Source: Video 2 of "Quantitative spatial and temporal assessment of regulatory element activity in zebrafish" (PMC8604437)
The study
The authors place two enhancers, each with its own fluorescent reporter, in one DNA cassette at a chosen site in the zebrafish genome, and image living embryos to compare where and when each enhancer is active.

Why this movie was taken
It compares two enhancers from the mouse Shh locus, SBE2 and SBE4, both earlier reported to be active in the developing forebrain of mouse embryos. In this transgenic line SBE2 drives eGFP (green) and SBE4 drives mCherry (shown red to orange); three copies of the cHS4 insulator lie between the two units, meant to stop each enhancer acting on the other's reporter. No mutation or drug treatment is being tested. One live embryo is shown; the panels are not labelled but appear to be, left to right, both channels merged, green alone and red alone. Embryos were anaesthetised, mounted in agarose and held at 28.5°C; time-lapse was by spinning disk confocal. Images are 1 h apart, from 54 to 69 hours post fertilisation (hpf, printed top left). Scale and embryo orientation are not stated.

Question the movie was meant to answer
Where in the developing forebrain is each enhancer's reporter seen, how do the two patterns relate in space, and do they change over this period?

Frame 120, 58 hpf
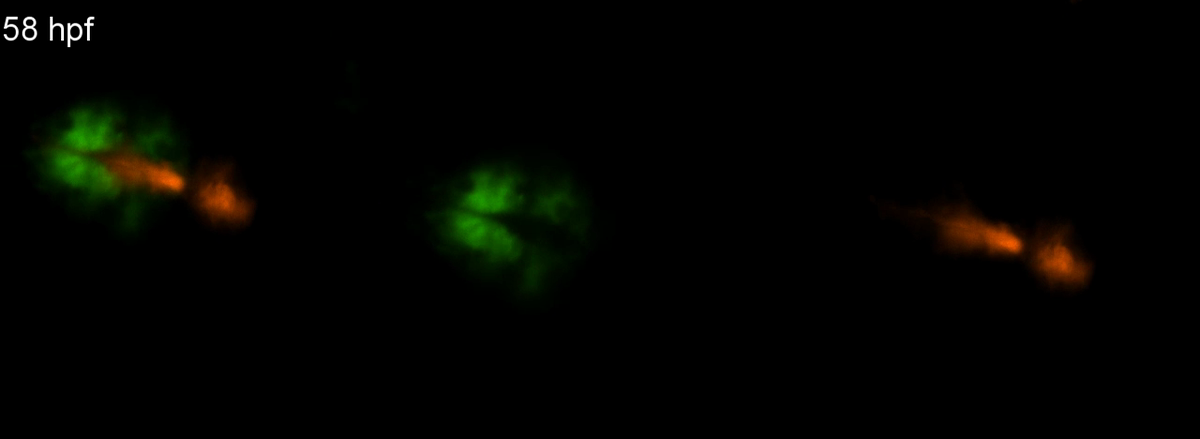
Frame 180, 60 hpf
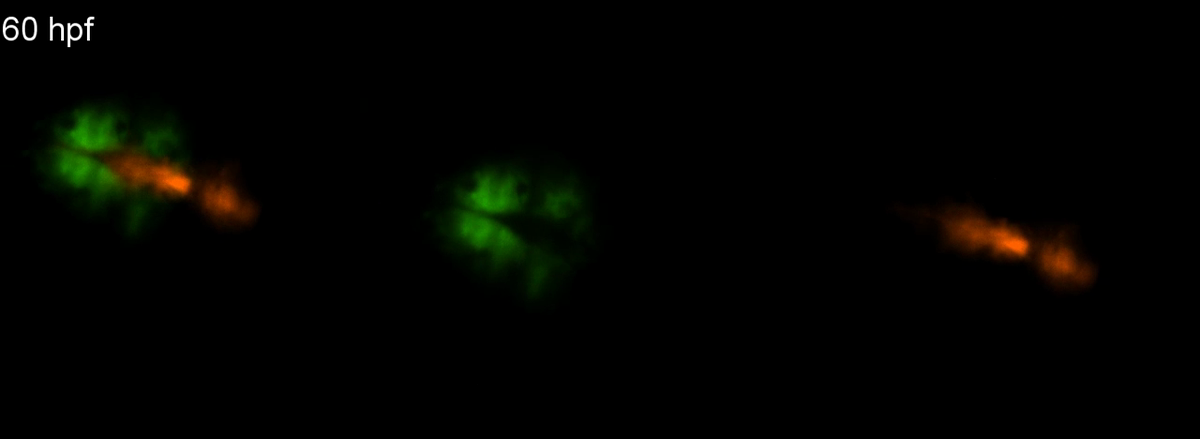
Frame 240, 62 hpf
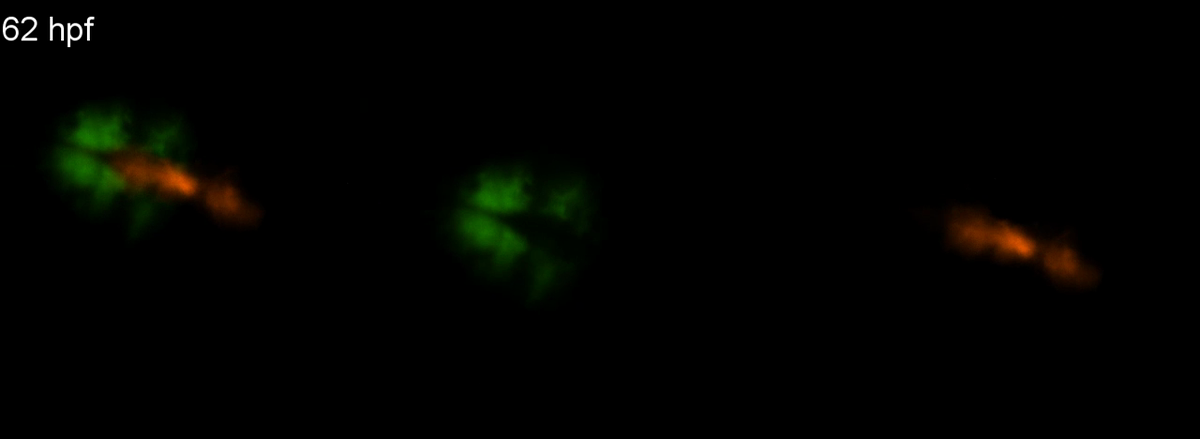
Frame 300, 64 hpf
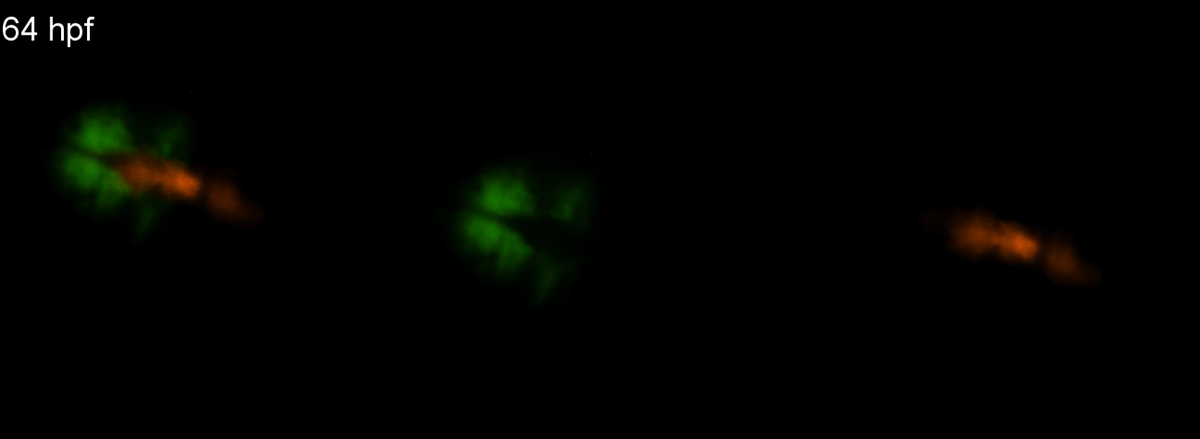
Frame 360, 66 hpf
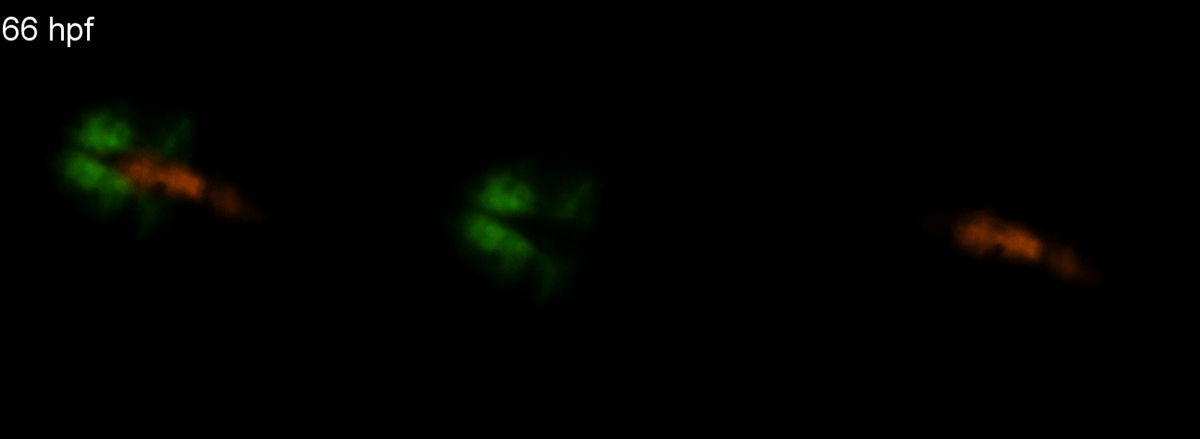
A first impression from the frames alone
Two cell populations reading the same SBE4 transgene follow opposite courses. Seen: the separate group starts as one of the brightest mCherry domains and fades almost continuously until barely visible at 69 hpf. The wedge's tip brightens around 58-60 hpf and then declines slowly. Established: both populations carry the same insertion and the same stable fluorophore, so uniform bleaching or detector drift should affect both. Inference: SBE4 may switch off earlier in the separate group (different regulators, or cells leaving a Shh-competent state), or reporter may be diluted by division or lost with dying or departing cells. The background does not mention two SBE4 compartments with different lifetimes. The main alternative is that the group turns deeper or is covered by pigment as the head reshapes, since it sits at the edge of the labelled tissue.

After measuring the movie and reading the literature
One of two red brain patches fades faster
In one zebrafish embryo (1 of 1), a separate patch of cells marked by the SBE4 enhancer loses about nine tenths of its red signal between 54 and 69 hours, while the neighbouring wedge of marked cells first brightens and then loses about half, but the movie cannot show whether the enhancer switches off or the patch is simply seen less well.

The tests that would settle the cause, depth stacks, a constant reference label, mCherry mRNA and a second embryo, are not available here. The fade itself is real in 1 of 1 embryo.

SBE4-mCherry marks a midline wedge and, beyond its tip, a separate patch. The patch falls from 249 to 29 grey units between 54 and 69 hpf; the wedge tip rises from 182 to 232 by 60 hpf, then falls to 100. The patch starts brighter than the tip (ratio 1.37) and ends much dimmer (0.29). This reversal excludes uniform bleaching, detector drift or display scaling as the whole cause; restoring a plausible hidden black level still leaves the patch fading about twice as fast. The courses are opposite only to about 60 hpf; then both decline.

The cause is open. If SBE4 merely switched off, a stable fluorescent protein should linger, so a 3-6 h half-time needs another loss, such as bleaching that continued synthesis hides in the wedge (inference). Alternatively the patch is seen less well as the head reshapes. It narrows and its distance to the tip shrinks from 72 to about 50 pixels. Its loss relative to the tip is fastest at 57-60 hpf, when it approaches the tip fastest. However, the patch keeps losing ground at 60-66 hpf, when its geometry is quieter and its absolute fade is quickest. It also does not become blurrier. Those results count against a purely optical account.

The green SBE2 lobes beside the wedge give a rough reference. The tip keeps step with the upper lobe throughout (ratio varying by 8%) and with the lower lobe only after 58 hpf. So the wedge's slow decline looks like a shared, regional loss, and the patch is the outlier. That does not say whether the patch differs in optics or in enhancer activity. Pigment is unlikely after PTU treatment.

No other movie can test this: Video 1 is a single 30 hpf stack and Video 3 lacks SBE4. A caudal SBE4 streak at 96 hpf in the dye-swap line argues weakly against permanent shutdown.

Figure 4A displays the fade; its supplement shows only genotyping; the passages read do not mention two SBE4 compartments. The nearest known result is regional loss of Shh from the hypothalamic midline, earlier and discussed for SBE2. I found no published SBE4 time course in open papers.

Verdict: an unequal fade, seen once. A change of view (about 45%) and earlier SBE4 decline (about 40%) are close to evenly matched.

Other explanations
1. SBE4 activity ends or drops earlier in the group, with bleaching or turnover revealing it (about 40%). For: same insertion and fluorophore, order reversal; unequal fade goes on at 60-66 hpf when geometry is quieter; both halves of the group fade. Against: no mRNA, destabilised reporter or second embryo; half-time short for transcription stop alone; in the dye-swap line a caudal SBE4 streak is present at 96 hpf, same cells or not unknown.
2. Cells of the group die, leave or dilute the reporter (about 10%). For: group narrows. Against: no departing cells or debris seen; single cells not resolved.
3. Pigment or another obstruction (about 3%). Against: PTU from 24 hpf. For: small dark spots in the green panel.
4. Uniform bleaching, detector drift or display scaling alone (under 2%). Against: order reversal and offset test.

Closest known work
Nearest opened paper: PMC4285088, a review: Shh is downregulated in the ventral midline of the basal hypothalamus while persisting on either side (zebrafish counterpart 22-28 somites), with Tbx2/3 repressing through Sox2 and SBE2. Same: regional shutdown of forebrain Shh. Differs: earlier stage, endogenous gene, SBE2 rather than SBE4. What is left as new: an unequal decline of an SBE4 reporter in two domains at 54-69 hpf, in one embryo, cause unknown.
Others, all opened in passages:
- PMC8604437 (source): same images, fade not discussed.
- PMC7016197: zebrafish shha at 48 hpf in floor plate and periventricular basal hypothalamus; possible identities, no SBE4.
- PMC8047142: mouse SBE2 deletion; SBE3/SBE4 mentioned as overlapping enhancers.
- PMC4452300: dual-colour zebrafish SBE2 test, no SBE4 passage found.
- PMC2992049: coelacanth shh enhancers in zebrafish, no SBE4 passage found.
- PMC5831802: zona limitans enhancers are SBE1 and SBE5.

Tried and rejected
- Display offset: even 100 grey units does not equalise the half-times (9.9 against 14.7 h).
- Saturation: present, but works against the finding for the group.
- Interpolated frames: not exact averages.
- Blur as a depth proxy: no progressive blur; inconclusive.
- Geometry timing as a test of tilt: mixed. Relative fade and approach peak together at 57-60, correlation 0.55 over smoothed, autocorrelated series, but the fade continues at 60-66.
- Green lobes as an optical reference: upper lobe supports a shared factor; lower lobe only after 58 hpf. The a check lower-lobe values after 64 hpf caught the front lobe and are replaced by a check. Image-to-image steps correlate tip/upper lobe 0.44, tip/lower lobe 0.05.
- Straight caudal edge as stack clipping: seen by eye, edge gradients not decisive.
- First segmentation failed after 67 hpf and was redone.
- Video 3 as bleaching control: near saturation, red falls then recovers; different line and settings.

